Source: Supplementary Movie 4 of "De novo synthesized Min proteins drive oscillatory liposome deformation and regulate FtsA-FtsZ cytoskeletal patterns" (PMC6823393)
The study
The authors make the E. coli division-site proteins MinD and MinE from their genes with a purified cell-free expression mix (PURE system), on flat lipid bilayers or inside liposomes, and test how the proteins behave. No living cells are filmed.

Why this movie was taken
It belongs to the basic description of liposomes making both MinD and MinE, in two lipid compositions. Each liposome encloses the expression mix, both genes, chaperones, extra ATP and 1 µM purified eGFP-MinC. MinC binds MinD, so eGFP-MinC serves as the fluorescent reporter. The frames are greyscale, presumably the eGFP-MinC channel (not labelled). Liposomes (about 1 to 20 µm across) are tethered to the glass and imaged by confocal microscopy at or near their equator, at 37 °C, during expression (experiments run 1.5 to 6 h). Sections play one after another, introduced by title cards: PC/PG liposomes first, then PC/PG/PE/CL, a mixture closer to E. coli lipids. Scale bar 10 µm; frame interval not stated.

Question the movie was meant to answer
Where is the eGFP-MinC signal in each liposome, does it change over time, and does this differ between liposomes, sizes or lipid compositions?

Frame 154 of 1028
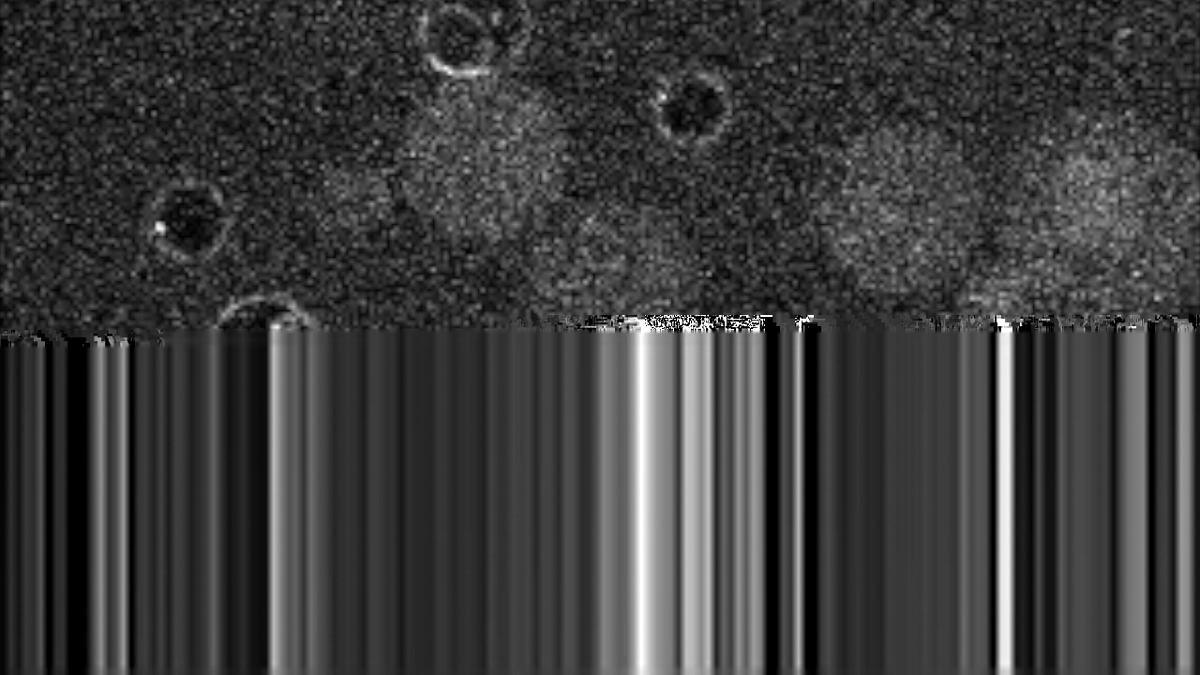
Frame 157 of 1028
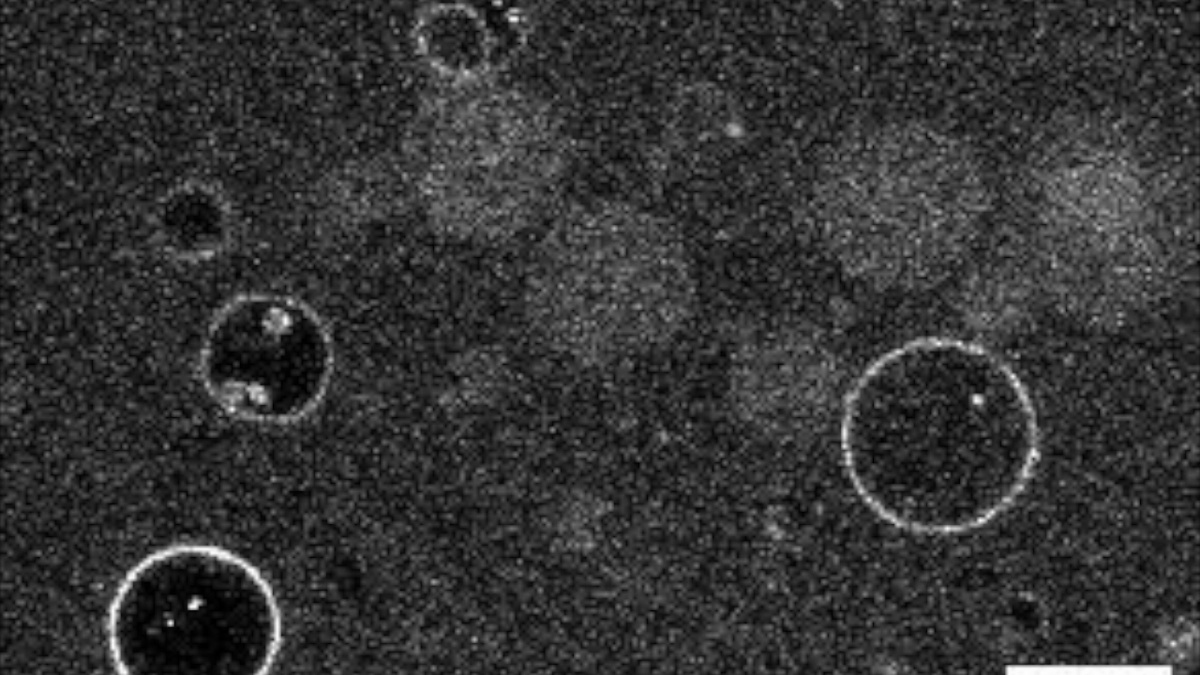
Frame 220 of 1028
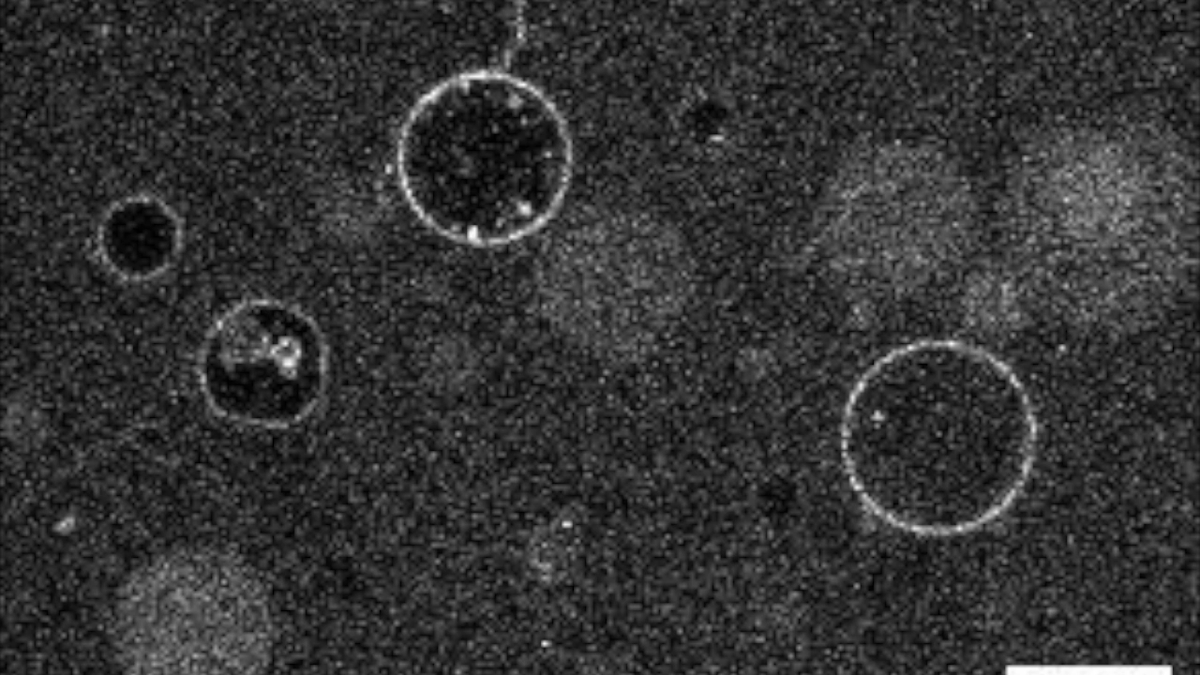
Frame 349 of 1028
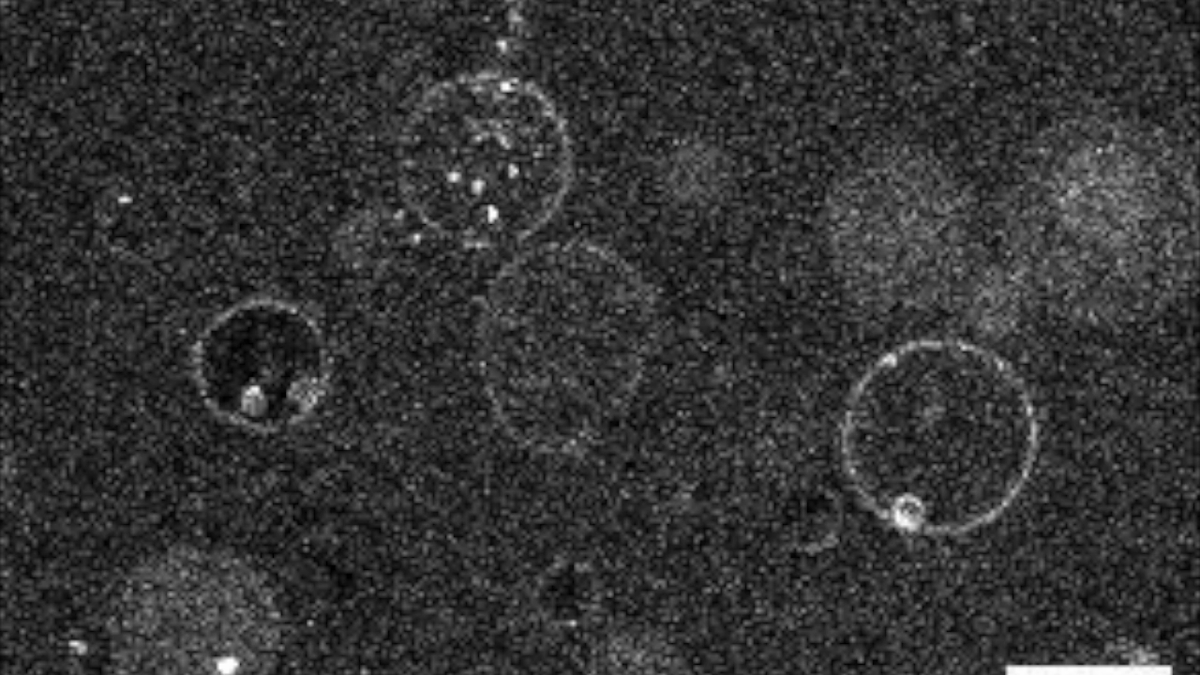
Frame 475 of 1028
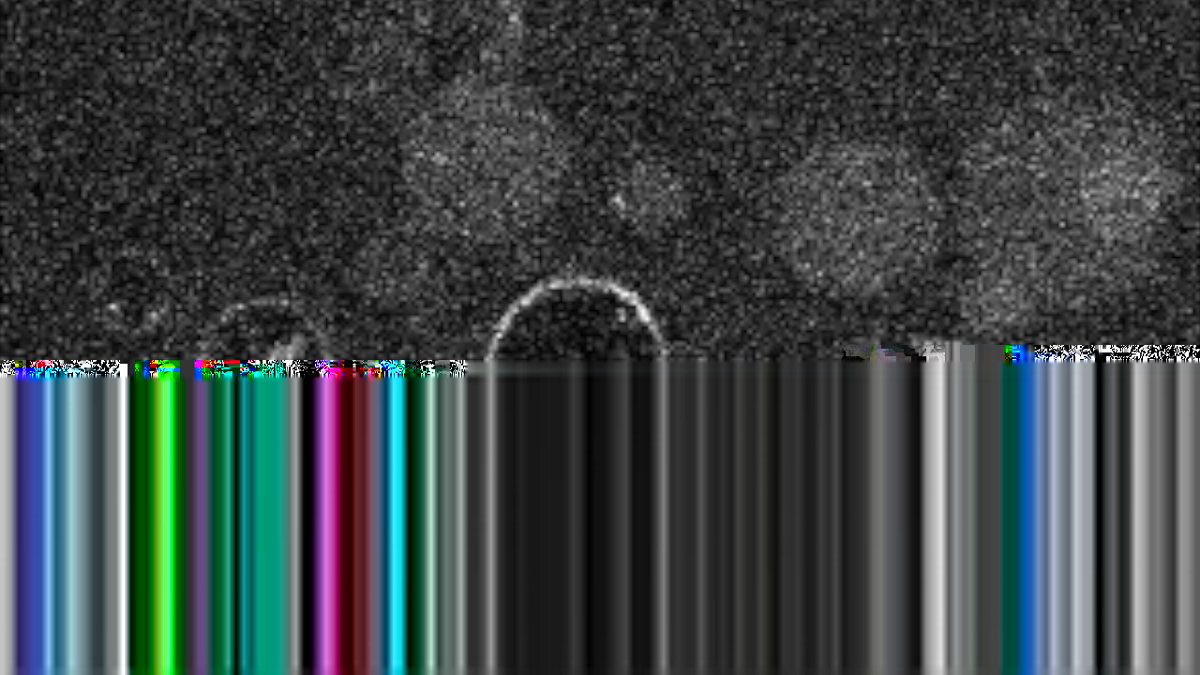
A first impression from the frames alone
Inner membranes take up MinD before the outer membrane does, as if priming each cycle. Seen: at 117 the upper liposome holds many bright inner spots while its lumen is filled and no clear rim exists. At 349 the spots are again bright while the rim is only starting. They coexist with a strong rim at 220, 264 and 497, and are absent when the lumen is filled after release (205, 293, 380). The lower liposome shows bright points at its edge or interior while lumenal at 234 and 349, and is bound at 264 and 380. Known: MinD binds membrane cooperatively. Inference: small inner vesicles may reach the recruitment threshold first because of curvature, lipid packing or local MinE depletion. They could merely bind early, or actually trigger binding on the outer membrane. A trigger role is not shown.

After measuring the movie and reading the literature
Tiny inner specks run ahead of the rim
In four of six oscillating liposomes checked, tiny membrane-like specks inside lit up with the Min reporter before the visible outer rim at 12 of 28 cycle starts, and in the best-measured liposome they also tended to fade first, but nothing shows that they start the cycle and one liposome with membrane dye shows no lead by the small specks.

Small bright bodies drift inside some pulsing liposomes. The first reader proposed that they bind MinD before the outer membrane and might prime each cycle. The order is real in some liposomes; priming is not supported.

Two limits come first. There is no z-stack, and movie 4 has no membrane dye. The one dye-labelled liposome, in Movie 9, shows spots and rim rising together at both partial onsets.

In the upper liposome, sampled about every 2 s for 15 cycles, three onsets show spots while the rim is near baseline and three show bright spots with the rim 40% risen. Two marginal cases are at noise level and seven jumped in one step. None shows the reverse, and 19 control frames have no spot. The neighbour shows one spot before its rim at three of eight onsets, and one ambiguous one-sided onset. Movie 6 adds two liposomes: two of three onsets in one; in the other, one for and one against. Altogether 12 of 28 onsets in four liposomes support the order. The lower liposome shows none in four readable onsets, but all were one-step.

The end of the cycle matters as much. At matched rim brightness in the upper liposome, all three rising frames hold five spots, while only one of six falling frames holds even one. The small-spot signal is shifted 0.70±0.13 acquisitions earlier, about 1.5 s in 21 s, in 14 of 15 cycles. A fixed detection threshold does not explain this. The early fade is not complete: six of 15 last-rim frames still hold one to three spots.

The first reader missed larger bodies that stay lit after release, at 279, 327 and 375, in later cycles, and in Movie 6. This suggests a size effect, but my size split was too weak to test it.

The best reading is that small inner membranes share the pool and run slightly ahead, perhaps because small bodies fill and empty faster. Cause, lipid identity in this movie, and an earlier start at an unseen cap are untested; the ~6% lumen loss at 117 and 165 argues against a large hidden start, less so at 213.

The paper shows the spots in Figs 3 and 5 but neither plots nor discusses their timing in the text passages, figures and Supplementary Figs 8-11 I examined. The nearest opened paper, PMC6667215, ties Min behaviour to surface-to-volume ratio without inner bodies. What is left is a modest phase order in some liposomes.

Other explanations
(1) Detection bias, small spots crossing threshold first. Against: at matched rim 0.33-0.48, 3 of 3 rising frames have 5 spots and 1 of 6 falling frames has one. For: only 3 rising frames. ~12%.
(2) Outer membrane binds first at an unseen cap. For: single plane; one-sided rim starts in the neighbour; lumen already down ~18% at 213 and a third at Movie 6 frame 55. Against: lumen down only ~6% at 117 and 165. ~15%.
(3) Raster timing: spots at 165 lie only in the lower half. Cannot explain 117, 351 or 443, with spots in both halves. ~5%.
(4) Lipid-free aggregates. Against: dye on Movie 9 spots, none with MinE alone. Not tested in movie 4. ~12%.
(5) Trigger of each cycle. For: order only. Against: the specks also fade early, Movie 6 frame 808 has rim rising almost without them, and Movie 9 is simultaneous. One-step onsets say nothing either way. ~8%.
(6) Noise: excluded for the clear frames (0 of 19 controls), not for the two marginal ones, which I dropped.

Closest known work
Nearest opened: PMC6667215 (passages), Min waves in lipid microdroplets. Same: confinement and surface-to-volume ratio set membrane binding, with pulsing before stable waves. Different: one enclosing membrane, no inner bodies. Left as new: the order of inner specks and outer rim within one shared lumen.
PMC6823393 (source, passages and figures): same liposomes, no timing of inner bodies.
PMC7986748 (passages): MinDE on flat vesicle stacks, notes large surface-to-volume ratio enhances dynamics; no onset order in passages read.
PMC8175580 (abstract only): bulk height and gradients control Min patterns.
Litschel 2018 'Beating vesicles': not found in the open set, not read; it could contain similar inner bodies.

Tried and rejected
Trigger reading: unsupported. Movie 5 as an independent repeat: same recording. Two marginal onsets (k=62, 138): dropped, noise level. My earlier use of one-step onsets and the lower liposome against triggering: withdrawn, they cannot resolve order. Blob-area split: weak (big-blob correlation 0.17; some large bodies fell in the small class), so no size statistic is claimed. Other bright-body frames outside binding: upper k=146 (score 69), Movie 9 k=68 (score 71), both unexplained. The Movie 9 body lit at k=15-16 is visible by eye but scores 40-42, within that movie's filled-lumen range (up to 50). Movie 9 circle fits were poor on deformed frames and dye came from a coloured display. Movie 6 A changes shape, so its rim values are low by misfit; at 58 the ring is plain but the fitted rim is near baseline. Neighbour rim test at k=7 (0.34) used a small mask probably contaminated by the upper rim and was discarded; one at k=39 gave -0.21.

